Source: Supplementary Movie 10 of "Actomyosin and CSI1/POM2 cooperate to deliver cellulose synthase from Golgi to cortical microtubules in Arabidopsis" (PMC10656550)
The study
Cellulose synthase complexes work at the plasma membrane but are thought to be assembled in the Golgi. The authors use live imaging, mutants and inhibitors in Arabidopsis seedlings to ask how the complexes leave the Golgi, and what the cytoskeleton and its partner proteins do in this.

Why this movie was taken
Golgi bodies in plant cells travel along actin filaments, driven largely by three myosins (XI-K, XI-1 and XI-2). The movie shows the triple knockout of these myosins (xi3KO), part of a comparison with control cells. It is a single panel from an epidermal cell, by default in the basal, non-growing region of a 4-day-old dark-grown hypocotyl. Green is GFP-STL2, a tagged STELLO protein that marks Golgi bodies, often seen as rings. The yellow arrow marks the Golgi body being followed; the yellow arrowhead marks a point the authors track. Spinning disk confocal; 9 frames, printed clock 0 to 40 s (about 5 s apart). Scale bar 2 µm.

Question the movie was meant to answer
How do the position and shape of the GFP-STL2 signal of a Golgi body change over time in a cell lacking these three myosins?

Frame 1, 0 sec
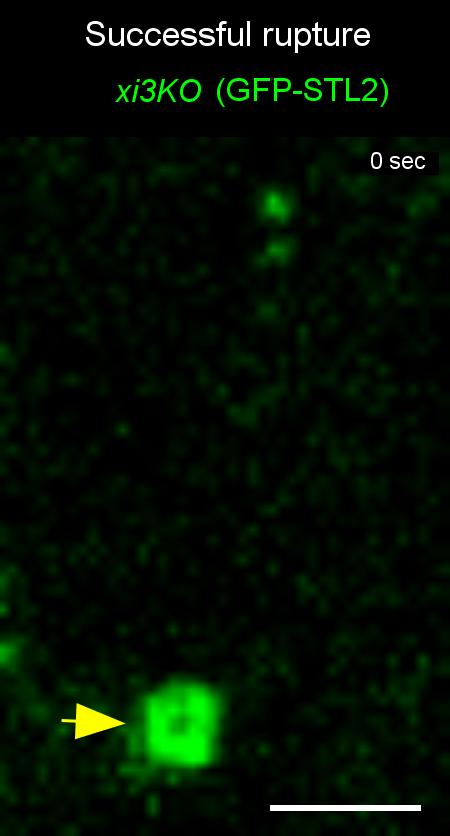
This is a single Golgi body in the cortical cytoplasm of a hypocotyl epidermal cell. A plant Golgi body is a separate, mobile stack of flattened cisternae, roughly a micrometre across. STELLO proteins are Golgi-resident and, from other work, bind cellulose synthases and promote their assembly into complexes, so GFP-STL2 marks the compartment where complexes are built rather than the complexes themselves. Normally, class XI myosins move along actin and carry or stream the stacks around the cell. The same forces could also stretch Golgi membrane and help pull pieces or carriers away from it. Removing XI-K, XI-1 and XI-2 tests how much of this movement and reshaping depends on those motors; actin itself and the remaining myosins are still there, so some force may persist.

At the start, the followed Golgi body is compact and intact: GFP-STL2 forms a closed, thick ring about 1 µm wide around a dimmer centre, as expected for a stack seen roughly face-on with STL2 richer toward the cisternal rims. No tubule clearly extends from it. Small, weak puncta several micrometres away could be small Golgi-derived compartments or stacks partly out of focus. The authors' "rupture" label announces an event not yet visible, and one frame cannot show motion.

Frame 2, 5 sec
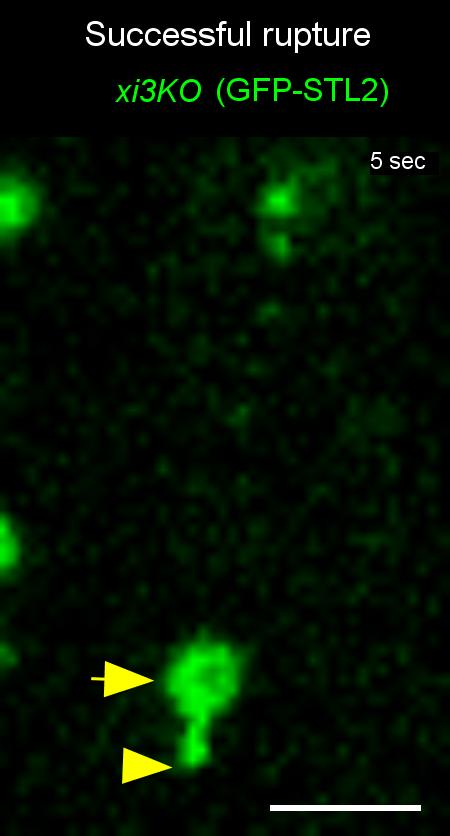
The Golgi body has moved and drawn out a tail of its own membrane. In 5 s the ring travelled about 0.7 µm, roughly 0.13 µm/s. That is slower than the mean of roughly 0.7 to 1.1 µm/s reported for Golgi bodies in tobacco leaf cells (PMC8514473, PMC4591342), but one short step in another species and cell type is a poor measure of what the missing myosins do. A narrow GFP-STL2 stalk of similar length now trails from its rear, slightly swollen at the tip and still continuous with the ring. The tip, at the arrowhead, lies close to where the trailing edge of the stack was at 0 s, so the body probably moved off while one spot on its rim stayed held, rather than a tubule being pushed or pulled outward. The holdfast is not labelled here; in the study's recording with labelled cytoskeleton, such tail ends are described as anchored at microtubules, so a microtubule is the likeliest candidate.

The ring is also less even, suggesting that the membrane is deforming or the stack is tilting. Remaining myosins, actin dynamics or cytoplasmic drag could supply the force without XI-K, XI-1 and XI-2. Nothing has ruptured yet.

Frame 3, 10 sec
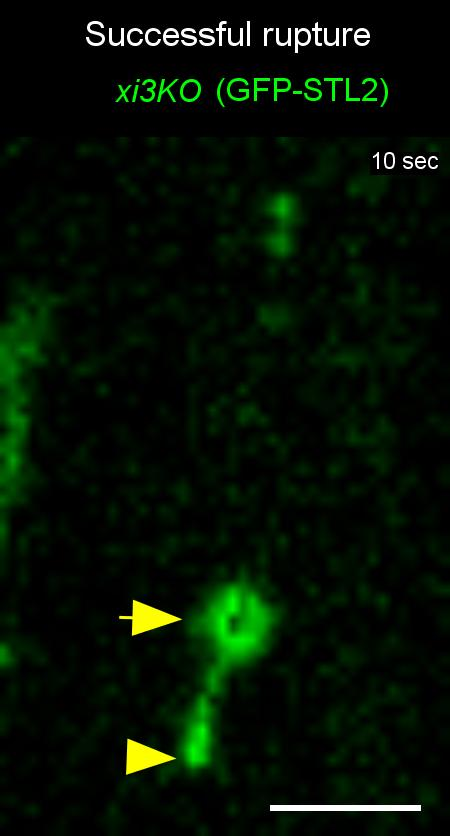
The Golgi body keeps moving away from the held spot, and its membrane tether stretches and thins. The ring moved about another 0.85 µm, roughly 0.17 µm/s, while the tether's tip stayed within about 0.1 µm of its earlier position. The tether has therefore about doubled, to around 1.4 µm. A moving body and a stationary tip strengthen the case for anchorage at the tip, though what holds it remains unknown.

The GFP-STL2 signal is now uneven along the tether: brighter and wider toward the tip, and about half as strong in the part nearest the ring, with the narrowest point about halfway. The signal there is still well above background, so the tether is continuous. Membrane and STL2 have probably collected distally while the middle narrows, a shape that can precede fission but does not show it.

The ring itself is round again with a clear centre, so the strain seems concentrated in the tether, leaving the main stack intact. Appreciable pulling therefore persists without XI-K, XI-1 and XI-2.

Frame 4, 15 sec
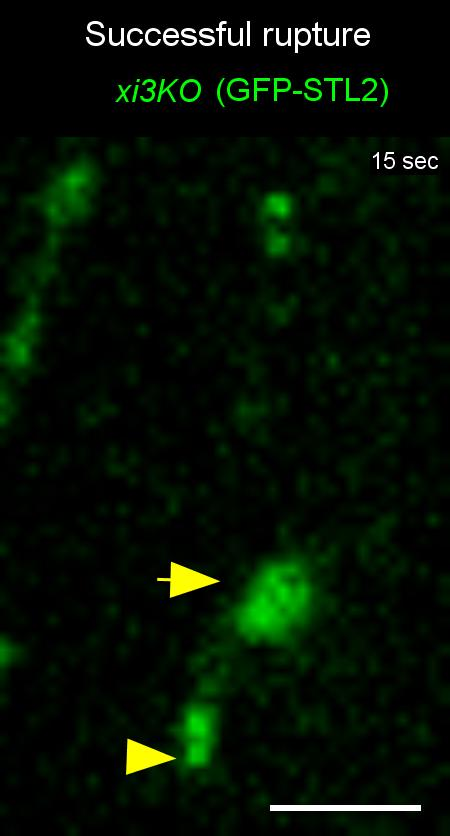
The tether between the Golgi body and its held tip has become very thin, but it still links them. The body moved another 0.6 µm or so (about 0.12 µm/s), veering more sideways than before, while the tip again stayed put, which strengthens the case for anchorage. Over most of the roughly 1 µm between them, GFP-STL2 has dropped to a faint trace that remains traceable above background from end to end. STL2-bearing membrane has probably been drawn into a thread finer than the microscope can resolve, leaving a compact distal piece about 0.8 µm long, with two bright spots about 0.35 µm apart, at the anchor. The trace lies slightly to one side of the straight line between the two, so tension may be low during this slow, turning step.

The main body has lost its clear central hole and is elongated roughly toward the tether. Tension may be stretching the stack, but tilting or a focus shift could also fill the ring.

A few micrometres away, another STL2-positive structure now spans two ends about 2 µm apart, joined by a weak strand, perhaps a second stretched Golgi body or two neighbouring ones.

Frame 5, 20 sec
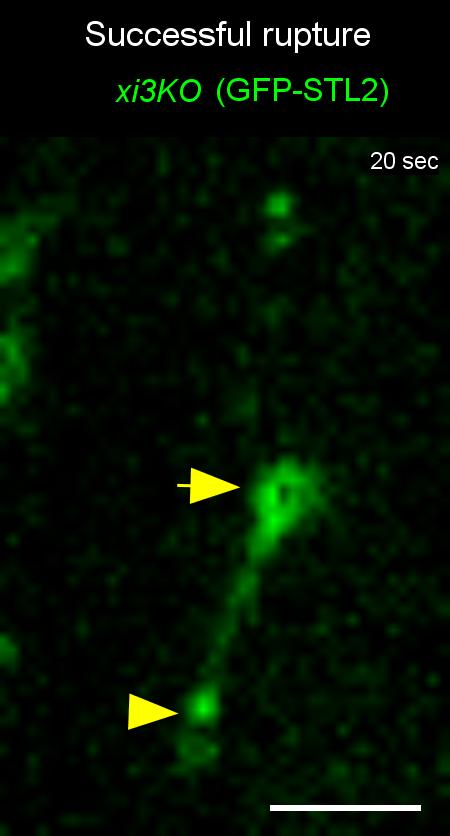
The tether is being drawn out further as the Golgi body speeds up. The body moved about 1.3 µm, roughly 0.26 µm/s and the fastest step so far, so substantial pulling is possible without XI-K, XI-1 and XI-2. A thin, nearly straight GFP-STL2 thread a little over 2 µm long now links it to the distal piece. It is about as faint in its middle as at 15 s, although longer, which fits a tether that lengthens by taking in more membrane rather than only thinning what it had.

The ring has regained its dim centre but tapers into the thread, a teardrop shape expected if tension is drawing membrane from the stack's rim.

At the far end, the two spots have become unequal. The brighter one sits about 0.2 µm nearer the body than at 15 s, while the other, now less than half as bright as it was, remains near the original anchor. The distal membrane is probably being stretched, with part of it slipping or starting to separate from the part still held. Full detachment is not visible.

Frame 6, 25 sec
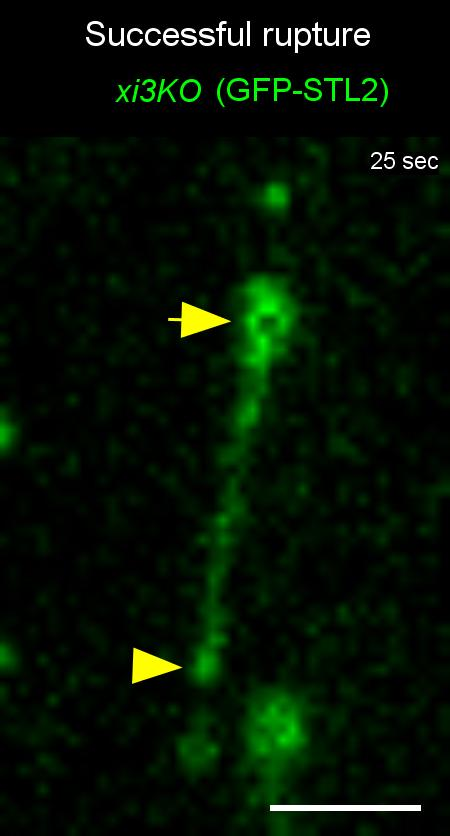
The Golgi body accelerates again, and the strain reaches the held end of its tether. The ring moved about 2.3 µm, nearly 0.5 µm/s and roughly twice the previous step, so fast transport still occurs without XI-K, XI-1 and XI-2, perhaps through remaining myosins or streaming.

A continuous, slightly beaded GFP-STL2 thread now runs about 4 µm from the ring. The brighter distal spot has dimmed and shifted about 0.5 µm toward the body, while the weaker spot stays at the original anchor. Their spacing has doubled to about 1.1 µm, with almost no signal between them. This supports slipping or separation there: a small STL2-bearing remnant has probably been left at the anchor, though an unresolved thread could still join the two. The dimming suggests that distal membrane is feeding the lengthening tether, but defocus could contribute.

A second Golgi body has appeared beside the anchor with its own faint tail, so such stretching may not be unique to the followed stack.

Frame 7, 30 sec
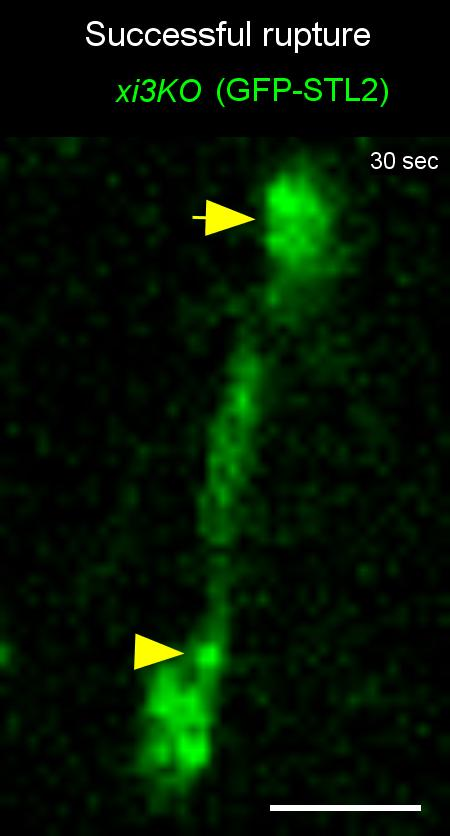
The Golgi body and its tether are now close to parting, and the weak point lies at the neck beside the body. The body moved about 1.4 µm (0.28 µm/s, slower than the last step), stretching its distance from the tracked distal spot to nearly 6 µm while that spot shifted only about 0.1 µm. GFP-STL2 fades almost to background just behind the body, whereas the middle of the tether has become thicker and brighter, with a second narrowing further back. The tether as a whole carries well over one and a half times the signal it had at 25 s, so gathering of its own membrane is not enough: the stack probably fed more membrane into it before the neck thinned, or the tether lies better in focus. Tension may have eased if the neck broke, but the link was also very dim at 15 s without parting, so a thread too fine or out of focus to see remains possible.

The main body has lost its dim centre, through deformation, tilt or overlap with the small stationary puncta that lay on its path.

The neighbouring Golgi body has apparently moved about 1.3 µm onto the anchor site, hiding the suspected remnant, so its separation can no longer be judged.

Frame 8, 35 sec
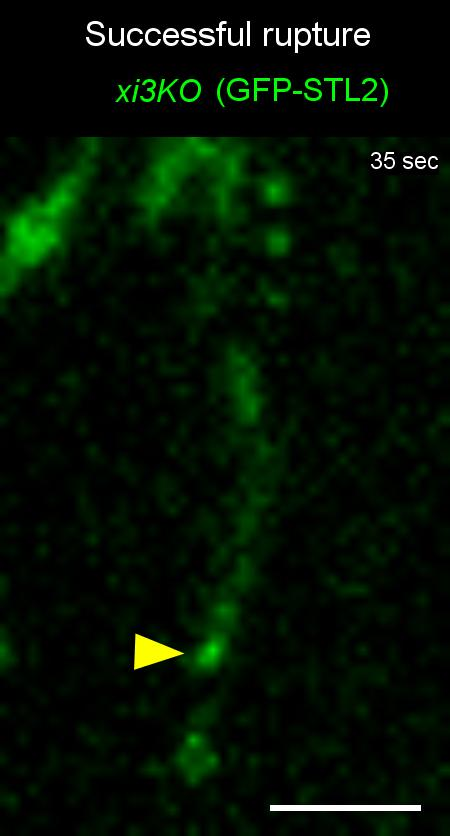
The Golgi body has now very probably torn free of its tether. It has left its earlier position, while the tether stays behind, still about 4 µm long and joined to the tracked spot, which has not moved. The tether's upper end lies where the thinned neck was at 30 s instead of following the body, and its middle has bowed sideways by about 0.4 to 0.5 µm. A strand still under tension should run straight, so the bend suggests that the pull has been released. Its GFP-STL2 signal has fallen to about half, too much for membrane merely spreading along it; it has probably moved partly out of focus or lost membrane.

The body probably left the field; the arch-shaped membrane nearby could be the same stack, deformed, or another one. Three small puncta near its former position are not fragments of it: they sit within about 0.2 µm of where the same three puncta were before the body arrived, so they are separate compartments that stayed in place as it passed.

The neighbouring Golgi body has left the anchor site, where a small STL2-positive compartment about 1.4 µm from the tracked spot fits the suspected remnant. The signal between them drops to background at its lowest, so they are probably separate, though an unresolved thread cannot be excluded.

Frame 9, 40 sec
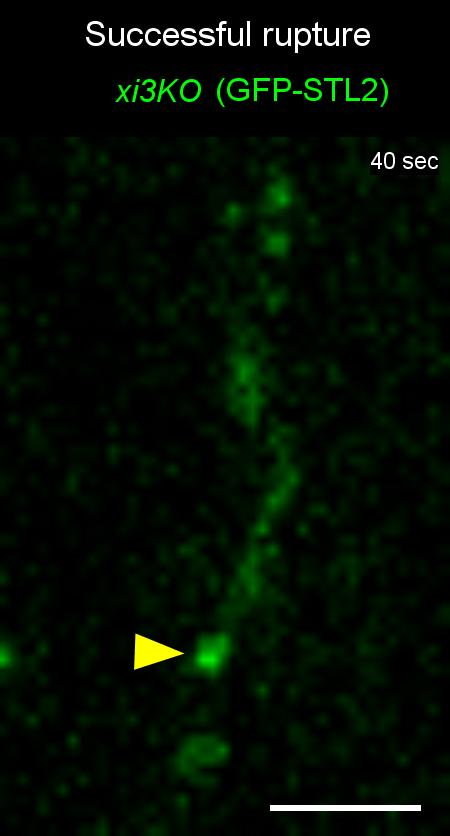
The torn-off tether stays in place after losing its Golgi body, which supports rupture: the large stacks and the arch-shaped membrane nearby are no longer in view, and the tether did not follow. Its middle has bowed a further 0.2 to 0.5 µm sideways, as a strand without tension would if cytoplasmic flow pushed it. GFP-STL2 now has a gap between an upper piece and the bowed segment, so the tether may be breaking up, though part could lie out of focus. Its total signal has not fallen further.

The tracked spot remains fixed and is more compact, while the stretch of tether next to it has dimmed, so nearby membrane may be drawing into it. The spot is also slightly brighter, but within the frame-to-frame variation of other stationary puncta. Below it, the suspected remnant keeps its place at the original anchor and has a dim centre, like a small ring, with no signal above background between them. They are probably separate, but it could be another small Golgi body. The puncta on the old path have barely moved since 0 s, so they may be held too.

In this cell, Golgi movement, stretching and probable rupture therefore occurred without XI-K, XI-1 and XI-2. The movie does not show whether cellulose synthase is in the released membrane, nor how often this happens.

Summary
STELLO proteins reside in the Golgi, and from other work they help assemble cellulose synthase complexes there (PMC4906169), so GFP-STL2 reports on the membrane where complexes are built. At 0 s the followed Golgi body was a compact ring. By 5 s it was moving away from a held spot on its rim and trailing a membrane tail. The distance from the body's centre to the tail end grew to about 1.8 µm at 10 s, 2.9 µm at 20 s, 4.6 µm at 25 s and 6 µm at 30 s. Over this time the body travelled about 7 µm, fastest between 20 and 25 s (nearly 0.5 µm/s). The tether was very thin at 15 s but stayed continuous. Its distal membrane showed two spots from 15 s: a tracked one that slipped toward the body and a weaker remnant that kept its place at the first anchor. At 30 s the neck beside the body had almost vanished, while the rest of the tether was brighter. By 35 s the body was gone from its path, probably out of the field, while the tether stayed behind, bowed sideways and, by 40 s, was gapped. Its tracked end stayed put. The membrane most probably ruptured at the neck between 30 and 35 s.

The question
In this cell without XI-K, XI-1 and XI-2, the Golgi body still moved, changing from a closed ring (0 s) to a ring with a tail (5 to 10 s), a teardrop with a long tether (20 to 25 s) and a body almost separated from its tether (30 s). STL2-positive membrane then remained behind without the body (35 to 40 s). The movie answers clearly for movement and stretching, and only partly for rupture: the break itself falls between frames, very thin links are hard to tell from breaks, and a neighbouring Golgi body hid the anchor at 30 s. In two of the study's ruptures not labelled as mutant (Movies 2 and 7), the bodies reached steps of about 0.3 and 0.6 µm/s and tethers of about 3 to 3.5 µm, and only a compact spot remained within 5 s of rupture. The mutant body's speed falls in that range; its tether was longer and outlasted rupture. One selected event on each side cannot show whether rupture is rarer or slower in the mutant.

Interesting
First, the tracked spot slipped about 0.9 µm toward the body between 15 and 30 s, more than half of it during the body's fastest step (20 to 25 s), and had nearly stopped before rupture. It may be an anchor that gives way under load and re-grips. In the study's other movies tail ends sit at microtubules or CSI1 puncta, so a microtubule anchor is the likeliest, but it is unlabelled here. I am fairly sure of the motion, unsure of the cause. Imaging STL2 with microtubules and CSI1 in this mutant, and in csi1 mutants, would test it.

Second, the released tether bowed but did not retract its full length into the spot within 5 to 10 s, unlike the two ruptures above. It may be attached along its length, perhaps to ER, or stabilised by a coat. My confidence is moderate, since some of it may be out of focus. Laser-cutting tethers during fast volume imaging, in mutant and control, would show recoil.

Third, small STL2 puncta ahead of the body stayed within about 0.2 µm of the same places from 0 to 40 s, although the body passed over or beside them. They may be held remnants of earlier ruptures; this is speculative. Longer recordings with labelled cellulose synthase would show their origin and whether they carry complexes.

